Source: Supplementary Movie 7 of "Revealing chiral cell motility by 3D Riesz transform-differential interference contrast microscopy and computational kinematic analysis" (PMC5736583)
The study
The authors develop a label-free 3D imaging method, which converts shadowed differential interference contrast (DIC) images into self-luminous ones (RT-DIC), plus computational motion analysis, and use them to measure how cells and their fine protrusions move.

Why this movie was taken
It follows individual points within one growth cone (cell #2) of an embryonic day 15 mouse hippocampal neuron cultured in collagen gel. The cell is unstained. The growth cone grows upward towards the objective, its body lies beneath the imaged volume, and filopodia extend upward. Only computer-tracked (tractable) voxels are drawn, not the cell itself. Six colours mark them; voxels that first appeared in the same frame share a colour, so colour is not a molecular marker. A colour bar labelled Time is also shown; its relation to the six colours is not explained. Single panel, 3D rendering, backside view. One volume per second; printed clock 0 to 4 min 56 s; played at 10x speed. Scale bar 1 µm.

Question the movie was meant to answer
How do individual tracked points in the growth cone move in 3D over time, and do they have any preferred direction?

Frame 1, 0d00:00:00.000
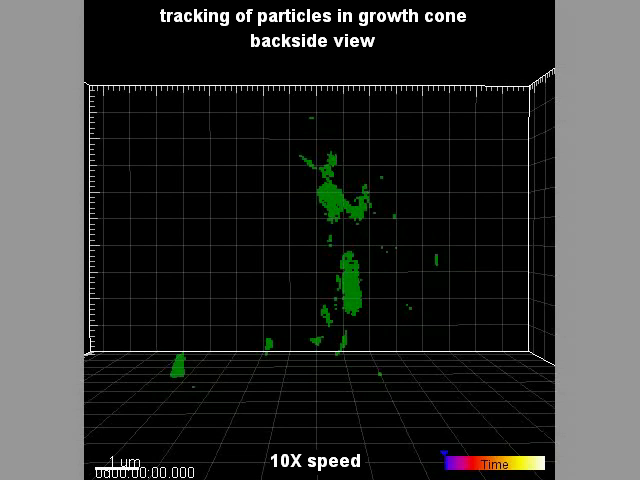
A hippocampal growth cone is probing a collagen gel, with its body below the imaged volume and its filopodia reaching up. In growth cones generally, filopodia are built on bundled actin that adds subunits at the tip while myosin II and membrane pushback drive the bundle rearward. The balance of the two, together with adhesion to the matrix, sets whether a filopodium extends, stalls or retracts, and rotation at the base can swing it sideways. Microtubules and vesicles move in from the axon behind.

The cell is unstained, so each tracked point is a refractive feature that could be membrane, an actin bundle or an organelle. The experiment asks whether such points drift tipward, toward the body or sideways, or have no shared direction.

At time zero the growth cone offers only a first cohort of trackable points. They concentrate in a branched upper group with a thin oblique streak, probably part of a filopodium, and an elongated lower group over 1 µm long, lying roughly along the growth axis and perhaps marking a thicker protrusion or its base. A few isolated points lie around them. The gaps are untracked and need not be empty of cell. No direction can be read yet.

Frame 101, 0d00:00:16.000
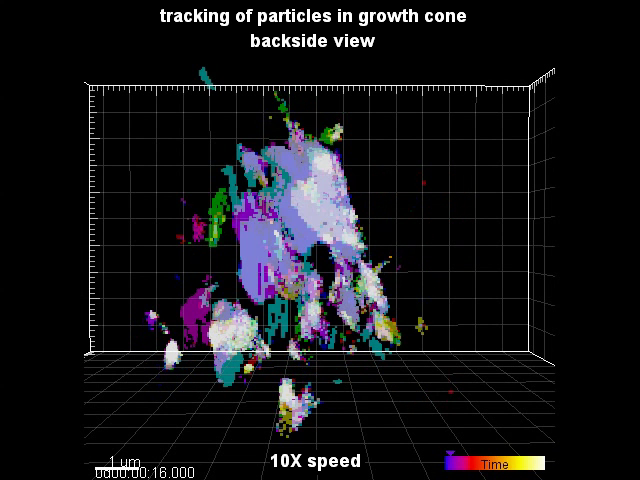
The growth cone is already active when tracking begins, so the first sparse seconds reflect the start of tracking rather than a quiet cell. RT-DIC renderings of this same cell show a full fan of filopodia, some extending and some retracting, from the first seconds. For about 7 s the trackable features stay few. The upper group edges tipward and sideways by a few tenths of a micrometre, while a compact feature near the base hardly moves, so no shared direction appears.

From about 10 s, new cohorts appear as whole patches, and by 16 s they form a mass roughly 3 µm wide and 5 µm tall with spiky edges. Actin growth could not build this in 6 s, since filopodia in other neurons extend at about 0.1–0.2 µm/s at most. These are existing protrusions becoming trackable, and the RT-DIC shape of the cone hardly enlarges meanwhile. Once tracked, the broad mass starts to edge toward the body, at roughly 0.04 µm/s, as rearward actin flow would predict. The filling confirms that the earlier gaps were not empty.

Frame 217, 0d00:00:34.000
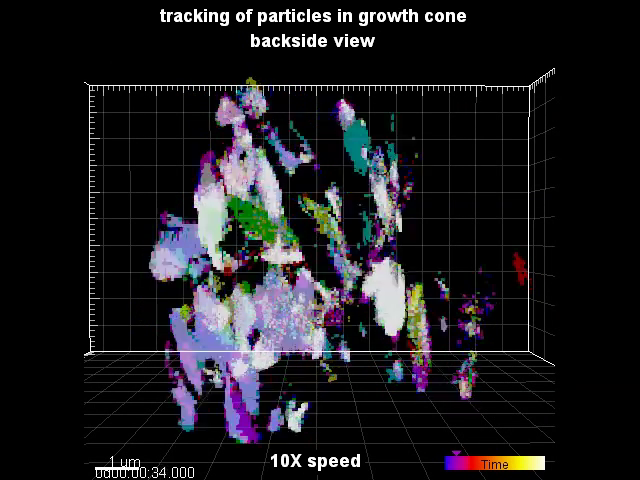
The growth cone carries two separate groups of protrusions, whose features share a local direction but not a common one. By 22–25 s one flank of the tracked mass has sharpened into a dense oblique streak several micrometres long, probably a filopodium or a fold of veil. New cohorts build up on the opposite flank, and from about 28 s an untracked gap widens between the two.

The streak's lower end then slides outward and toward the body, roughly 1 µm each way in 15 s. That pace is near the retrograde flow measured inside filopodia of other cells, about 0.15 µm/s (PMC8960877), so rearward flow combined with a sideways sweep is a reasonable guess. Its upper part breaks up, leaving a compact remnant by 34 s, but RT-DIC of the same cell still shows tall, slender protrusions standing on this side. The break-up is therefore lost tracking, not withdrawal. The opposite group keeps its tipward ends in place while new patches fill in near its base, probably existing cytoplasm or veil starting to move.

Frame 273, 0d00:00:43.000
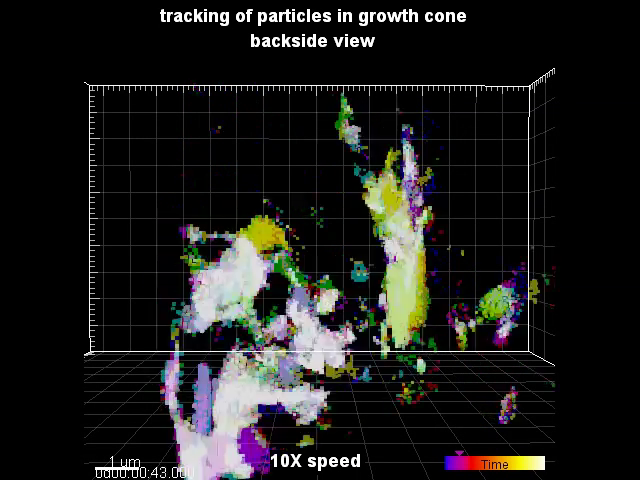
One flank of the growth cone drops out of tracking at its tips while the other becomes traceable along its length. In the broader group, the tipward features stay until about 37 s; by 39 s the upper patch has dropped closer to the base, leaving scattered fragments that are gone at 40 s. Its tracked summit ends about 3 µm lower. RT-DIC of the same cell shows this flank still standing at full height at 40–42 s, so the drop is lost tracking. Almost all of that flank carries a retracting velocity, however, so its contents are probably moving rearward, and the tracked features at its base spread roughly 1 µm toward the body. Actin flow pulled by myosin II, or loss of grip on collagen, could drive this.

On the opposite flank, a new cohort joins separate fragments from 40 s into a nearly continuous shaft, almost 5 µm long, with its upper end little changed. This reveals a protrusion that was already there. The earlier compact remnant no longer descends, so rearward movement is not equally strong everywhere. Direction remains local to each flank.

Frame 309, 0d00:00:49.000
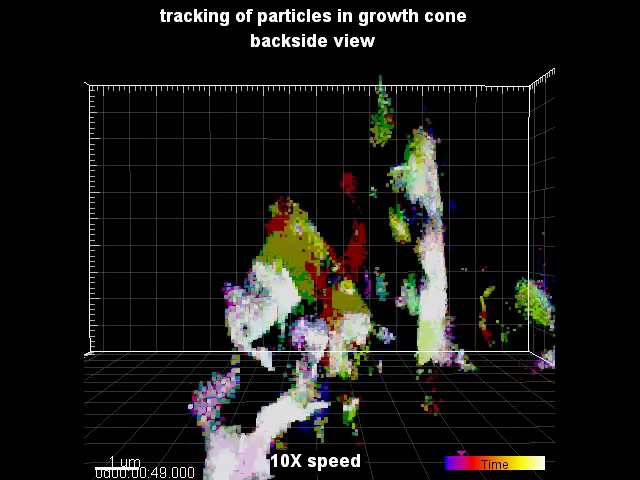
The growth cone now shows a shared direction: its features slide sideways together. Both flanks, the isolated fragment near the tips and the patch beyond the shaft each shift about 0.6–0.8 µm the same way, steadily over 6 s. In RT-DIC of the same cell the hub where the filopodia meet shifts this way too, while collagen fibres away from the cell stay in place. Stage drift is therefore excluded, and the cone itself moves, perhaps swinging on its axon or pulling on nearby fibres. This qualifies the earlier statement that direction is local to each flank.

The same features also sink toward the body, at roughly 0.05–0.1 µm/s in most regions. The shaft's summit holds its reach, so material apparently moves rearward within standing protrusions, as actin flow would do.

From 47 s, new cohorts fill the space beside and above the retracted flank, first as an oblique streak, then as micrometre-wide patches within a second. That outpaces actin-driven growth, so existing veil or cytoplasm probably became trackable as it moved.

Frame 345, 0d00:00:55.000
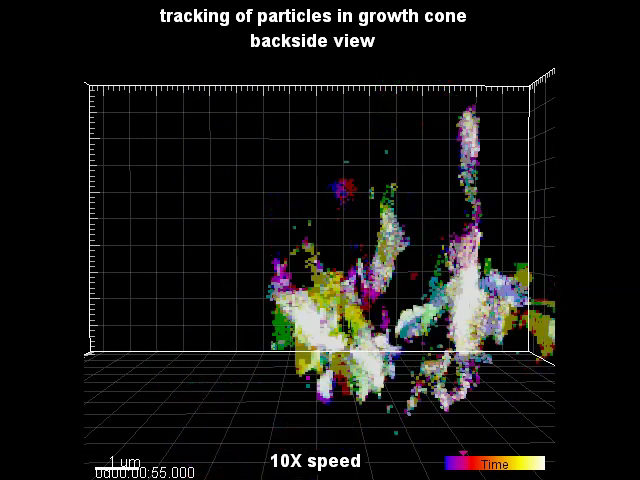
The growth cone keeps swinging sideways, now with an exception. The shaft and the retracted flank each move another 0.7–0.8 µm in the same direction, while one small isolated feature between them stays put. Stage drift would carry everything, so a swing of the cone or a pull through its protrusions becomes more likely, unless that feature is a fixed optical artefact.

Individual protrusions also move in their own ways. By 51 s the tip fragment links to the shaft's upper end, which leans at 53 s and is thin and upright by 55 s, consistent with a bending filopodium, though lost tracks could contribute. The flank's summit sinks about 1 µm, resuming its withdrawal.

Between the flanks, a new cohort at 51 s reveals a curved strand that becomes a slender protrusion about 2 µm long, probably existing structure. A rounded patch beside the shaft narrows into an oblique streak, perhaps a veil folding or turning edge-on. The large feature near the base disappears by 55 s, probably through lost tracking.

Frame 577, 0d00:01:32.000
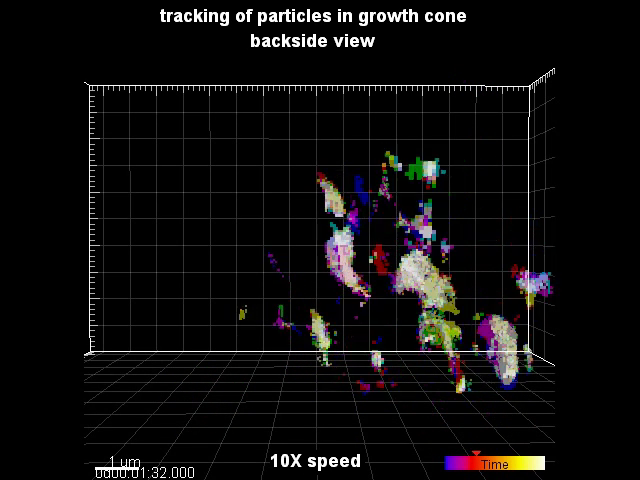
The growth cone's shared sideways slide dies out, and part of the cone later swings back, so that sideways direction was not a lasting preference. Until 61 s the retracted flank and the strand between the flanks shift another micrometre or so; by 67 s the flank has almost stopped, while a remnant at the shaft's base still drifts outward. Many features also settle toward the body at about 0.04–0.06 µm/s.

The upper shaft loses about 4 µm of tracked height by 61 s, and tracking falls to scattered fragments by 73 s. RT-DIC of the same cell shows a tall protrusion still standing on that side and a cone of unchanged extent, so neither collapse nor a quiet spell is needed; features have become hard to match. Points reappear near the shaft's old upper end at 80–85 s, as expected if it persisted.

New cohorts then reveal slender features, probably filopodia or veil folds. Between 85 and 92 s three shift 0.4–0.9 µm opposite to the earlier slide, with little change in height. Distant collagen does not move, so this is a movement of the protrusions, probably a return sweep.

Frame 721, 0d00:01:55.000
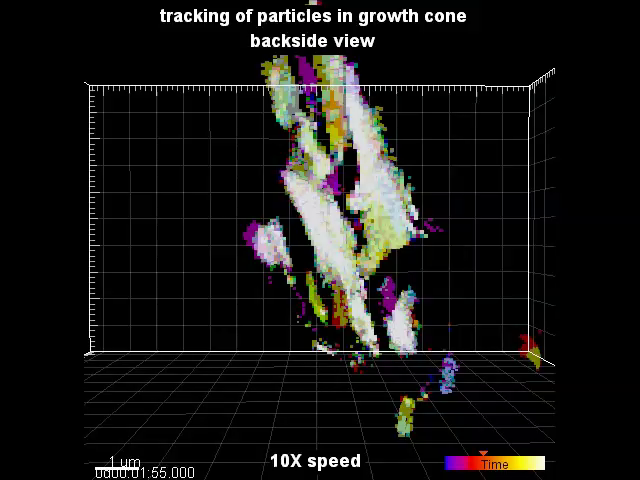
The growth cone now has many features moving the same way as more of it becomes trackable. Until 99 s its features stay patchy: one flank's shaft breaks up while neighbouring patches merge into a central mass. From 103 s new cohorts fill that mass and extend several micrometres tipward, too fast for filopodial growth. RT-DIC of the same cell shows that these tall protrusions were already standing.

By 111 s the cone's features resolve into two parallel oblique shafts, the clearer one almost 5 µm long. They look too thick for single filopodia, so bundled filopodia or folded veil are plausible, allowing for optical blur.

From 107 s the shafts, the upper column and a flanking patch all slide toward the same side, about 0.5–1.4 µm in 4 s and then roughly 0.6 µm more. The upper column initially outruns the shaft's base, which favours sweeping or bending of the protrusions. From about 111 to 115 s many features, most clearly on one shaft, also advance tipward at 0.1–0.2 µm/s, within the range of filopodial extension elsewhere. The large patch at the base of the trailing flank is lost by 111 s, perhaps through failed tracking. Shared direction thus recurs in episodes.

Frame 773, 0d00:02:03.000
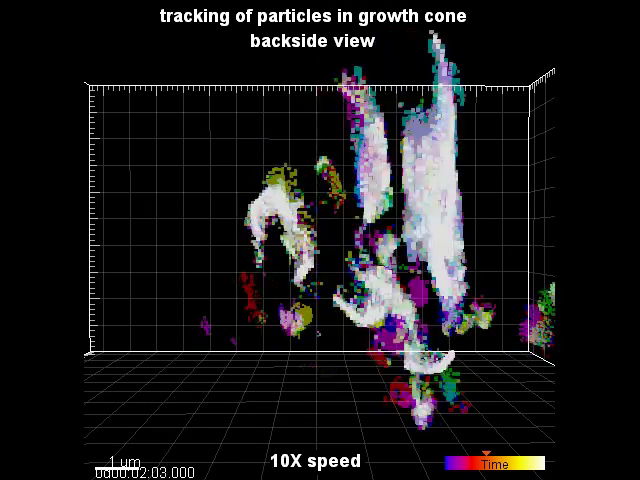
The growth cone's protrusions pause and then sweep, rotating as well as translating. Until about 117 s the shafts hardly move, while new cohorts fill the gap beneath the leading shaft within a second, probably revealing existing cytoplasm. From 119 to 123 s the leading shaft turns from oblique to nearly upright: its tipward end travels roughly 1.5 µm sideways, about twice as far as its lower end, which sinks only a few tenths of a micrometre toward the body. Neighbouring columns move the same way, and one closes up against it. This tip-over-base motion fits filopodia sweeping about their own bases. In other cells, twist generated in the actin shaft drives such sweeps (PMC8960877); uneven pull or release of an adhesion could also contribute.

The trailing shaft does not follow as a unit. Its upper part stays behind and joins the flanking patch in a hooked arch, while its lower part shifts sideways and a gap opens. Local anchorage to collagen could explain this lag, though lost tracks may exaggerate the break.

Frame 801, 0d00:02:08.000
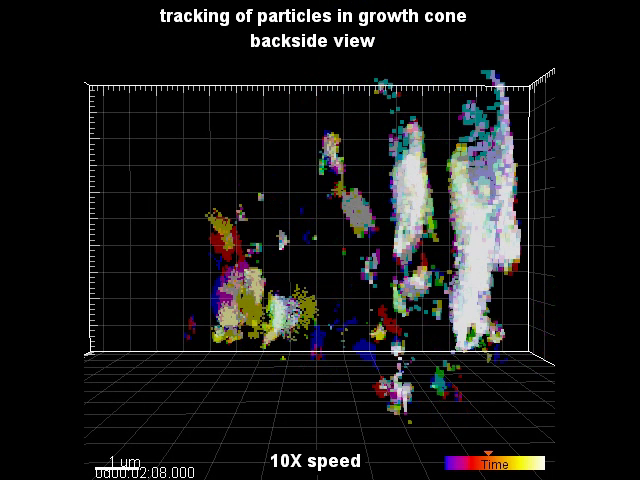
The growth cone's leading protrusions keep sweeping while much of the rest stays behind. Over 5 s the leading shaft's upper end travels about 1.4 µm sideways and sinks over 1 µm, while its lower end moves only about 0.3 µm sideways, so the shaft passes upright and its top spreads into two parts. The neighbouring column follows by roughly 0.6–0.8 µm with little descent. RT-DIC of the same cell, seen from the tips, shows the long filopodia on this side swinging round while the hub stays within about a micrometre, so individual protrusions turn about their bases rather than the whole cone rocking. The few tracked features lowest in this view creep slightly the opposite way; they may be shorter protrusions nearer the viewer, or a tracking remnant.

The trailing flank does not join in. Its hooked arch breaks up within seconds, a basal patch beside it stays almost still, and a new cohort at 125 s fills in next to it, probably existing cytoplasm. A separate feature ahead of the shaft also stays put until it is lost. Twist in the actin shafts could drive such a sweep, as reported in other cells (PMC8960877). The central basal mass vanishes by 128 s, probably through lost tracking.

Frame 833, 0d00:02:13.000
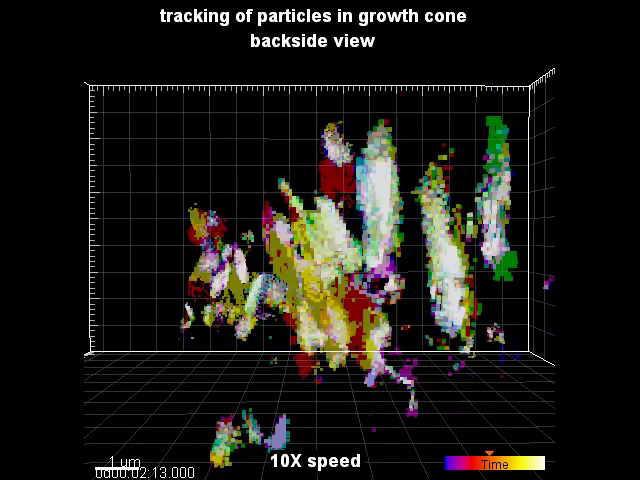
The growth cone's leading protrusions stop sweeping and swing back, so the direction of the last sweep was again temporary. Sideways motion nearly halts by 129–130 s, then reverses and speeds up: by 133 s the neighbouring column has returned about 0.8 µm. The leading shaft leans back as its tip moves roughly 0.6 µm and its base about half that, which fits turning or bending near the base. The trailing flank now joins in, shifting a few tenths of a micrometre. A switch in the twist or pull on each filopodium could cause the reversal. Visible collagen away from the cone does not move, so any elastic recoil must be in fibres right beside it.

The leading shaft separates at 129 s into two columns, and the outer one lags, so it was at least two adjacent protrusions; RT-DIC seen from the tips shows several long filopodia side by side here.

Between the flanks, successive cohorts from 129 s build a fan of oblique streaks several micrometres tall. This is too fast for actin growth, and RT-DIC shows a fan of slender filopodia already in place there.

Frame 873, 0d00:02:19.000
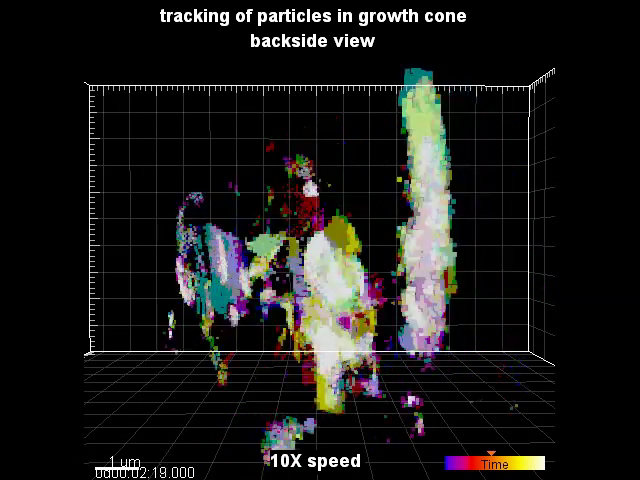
The growth cone's leading protrusions keep swinging back, now very unequally across the cone. The outer column of the leading side, which had lagged, moves about 1.5 µm and catches its inner neighbour, which moves about 0.9 µm, and by 139 s the two are tracked as one upright shaft. From 136 s the shaft's top and base advance almost equally, at about 0.3 µm/s, so it is carried more than bent. The central mass and trailing flank barely follow. A separate patch low and to one side moves about 1 µm the opposite way; in RT-DIC a low protrusion lies there, apart from the central base, so this shows independent filopodia rather than a cone rocking about a pivot.

Upper features on the leading side also sink at about 0.08 µm/s, in keeping with rearward actin flow.

Successive cohorts lengthen the outer column to over 6 µm, adding nearly 2 µm tipward within one second at 136 s. Its reach then hardly changes, so this is an existing protrusion revealed by motion, not growth; RT-DIC seen from the tips shows two long, nearly parallel filopodia here.

The central column tilts toward the central mass, then breaks up from 137 s, through retraction, folding or lost tracking.

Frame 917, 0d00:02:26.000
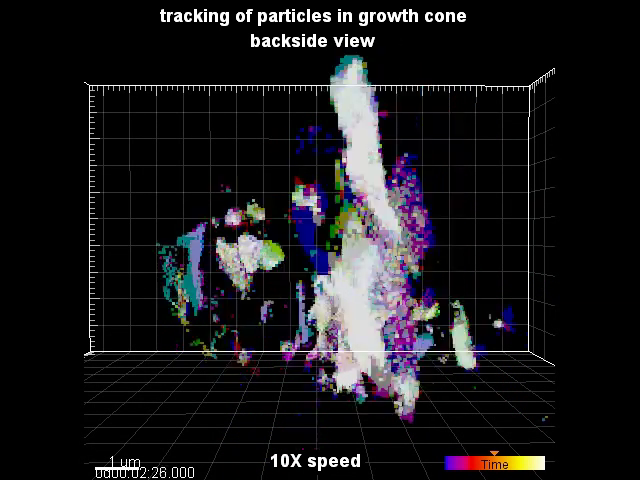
One long filopodium of the growth cone sways gently, then its upper half whips over. Until 142 s the tall shaft creeps about 0.2 µm toward the central mass, then its tip drifts about 0.5 µm outward by 144 s. In the next 2 s the tip swings back about 1.5–2 µm, close to 1 µm/s, while its lower end hardly moves. A slender feature first tracked beside the base at 142 s also stays almost fixed.

RT-DIC of the same cell, seen from the tips, shows what bends: the distal half of a long filopodium starts to turn about a kink partway along, while the half nearer the body and the neighbouring filopodia keep their place. So this is one protrusion folding, not the cone swinging. Sudden loss of a tip adhesion or buckling of a twisted actin shaft could give such speed; twisting and buckling have been seen in filopodia of other cells (PMC8960877).

As the shaft tilts, its lower points are replaced by new cohorts that fill the gap to the central mass. A sparser column lies where the shaft stood, possibly its neighbour left behind, or a tracking remnant.

The trailing flank meanwhile moves a few tenths of a micrometre away from the centre, so direction remains local as well as temporary.

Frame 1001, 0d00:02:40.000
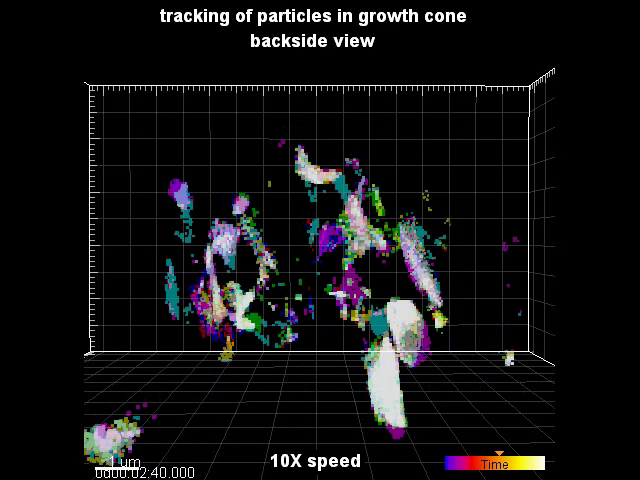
The bending filopodium completes its sweep, then its tip returns more slowly as features become hard to track. The tip swings roughly another 1–1.5 µm by 149 s, and the summit then drops about 1 µm by 151 s. RT-DIC of the same cell, seen from the tips, shows the distal half folding through most of a right angle about its kink, while the half nearer the body stays put. New cohorts meanwhile fill a broad sheet beneath it, probably neighbouring protrusions or veil set in motion.

From 153 s the tip cluster returns roughly 0.7–1 µm while the dense basal shaft shifts about 0.3 µm the opposite way; these may be different protrusions moving independently. A separate low feature to one side, first tracked at 151 s, moves about 1 µm downward in this view, toward the body or the viewer; its identity is unclear. Most upper features also settle toward the body, at about 0.05–0.1 µm/s.

From 155 s the sheet thins, leaving by 160 s slender curved strands and two compact basal pieces. RT-DIC shows the whole fan still standing, so this is lost tracking, not withdrawal. The trailing flank shifts slightly toward the centre.

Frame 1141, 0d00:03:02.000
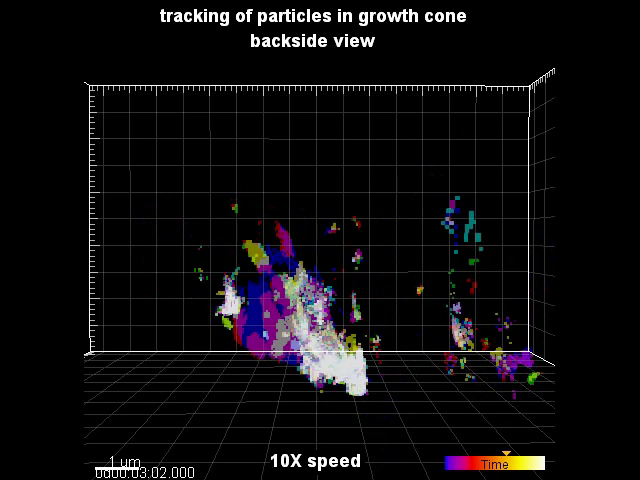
Part of the growth cone reverses again while tracking thins and then recovers. Until about 171 s the flank opposite the dense basal shaft edges outward by up to about 0.4 µm. By 174 s it has moved back about 0.5 µm toward the centre, then creeps a little further by 182 s. The central basal features and the deepest fragments shift the same way early in this return, so it looks like a slide. Collagen away from the cell stays in place, which excludes stage drift and points to a movement of the cone or its protrusions.

The tip cluster moves sideways by under 1 µm, then disappears by 174 s, and tracking thins to a few pieces by 178 s. RT-DIC of the same cell keeps the flanking protrusions standing through these seconds, mostly with retracting velocity. The apparent collapse is therefore lost tracking, while material probably continues to flow rearward, at about 0.04–0.08 µm/s where it can still be followed.

By 182 s broad new cohorts fill the gap between the flank and the central shaft, forming a mass about 3 µm wide and 4 µm tall. That is too fast for actin growth; RT-DIC shows protrusions already present there.

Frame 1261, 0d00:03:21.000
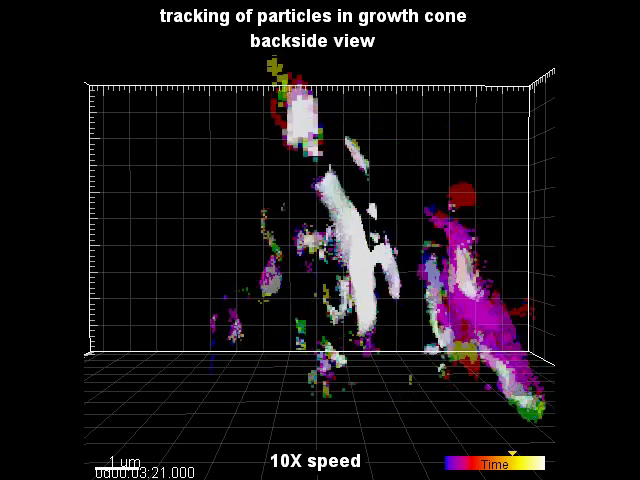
The growth cone begins its new burst by shifting protrusions tipward as well as sideways. By 185 s the filled mass is one dense oblique band, which by 192 s has resolved into two parallel shafts, probably neighbouring protrusions or veil folds.

The small feature above them then advances steadily to 201 s, covering about 1.5 µm tipward and a similar distance sideways since 185 s. The main shaft's upper end follows, and its lower end also rises nearly 1 µm after 192 s while moving less sideways. The pace resembles filopodial extension elsewhere, but tip growth alone would not lift the whole shaft. Push from the body below or a pull on collagen is plausible, although lost basal tracks could exaggerate the rise. The separate uppermost feature instead descends roughly 0.7 µm after 198 s, arguing against pure stage or focus drift.

The side shaft loses its upper portion, while new cohorts reveal an oblique mass about 5 µm long on the other flank within roughly 3 s, too fast for growth.

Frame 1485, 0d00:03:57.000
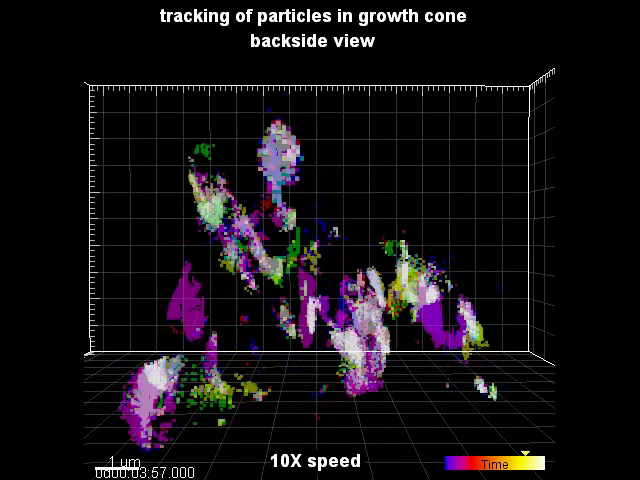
The growth cone loses its tipward gain and breaks into slender local pieces, then some protrusions sweep sideways. Its uppermost feature sinks about 0.5 µm by 207 s, while the main shaft's upper part becomes fragmentary. The tracked summit is about 1 µm lower again by 213 s, then holds until 219 s. RT-DIC of the same cell also dims and shrinks over these seconds and carries mostly retracting velocity, so real retraction probably contributes, at a pace compatible with rearward actin flow. By 213–219 s two strands meet in an arch, probably adjacent filopodia or a veil edge.

The oblique flank mass settles outward and toward the body between 219 and 225 s, then thins to a remnant by 231 s, through withdrawal or tracking loss.

From 231 to 237 s the top feature travels about 1.2 µm away from that flank and 0.6 µm tipward. A low patch on the opposite side shifts only about 0.2–0.5 µm the other way; RT-DIC shows a separate low protrusion there that is extending, so the two are probably independent filopodia. New cohorts fill the central base, revealing existing protrusions. Sideways direction again differs from one protrusion to the next.

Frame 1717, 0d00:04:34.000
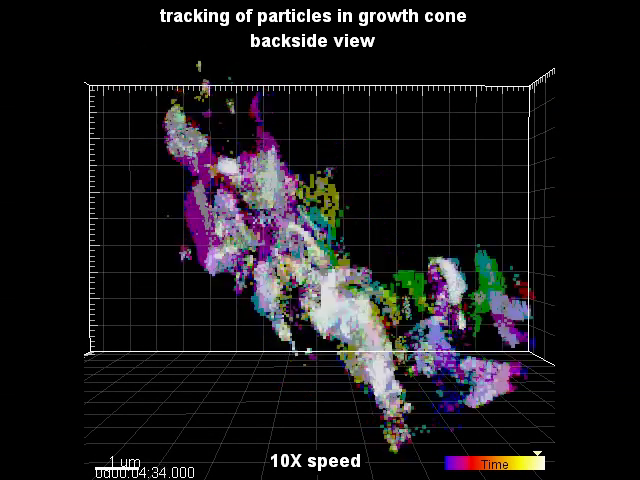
The growth cone goes from piecemeal movement to a broad rearrangement of its tracked features. From 237 to 249 s, new cohorts join scattered features into a broad set of upright shafts, probably existing protrusions and veil; by 256 s these fragment, with one slender strand standing apart on one flank.

That strand becomes an oblique arm, its tracked end rising about 2 µm by 268 s. Features that can be followed there climb only about 0.06 µm/s, so filopodial extension probably explains part of the rise and newly tracked material the rest; RT-DIC of the same cell confirms a tall protrusion on this flank. Features below them and nearer the centre meanwhile settle toward the body at about 0.02–0.08 µm/s, so tip extension and rearward flow seem to run together. The neighbouring arm's upper features appear to swing toward it.

By 274 s the gap has closed into a dense oblique band about 9 µm long, though its uppermost tracked end has sunk roughly 0.6–1 µm. New cohorts also spread along the opposite flank. Feature identities are uncertain in such dense patches, and the tipward gain is again brief.

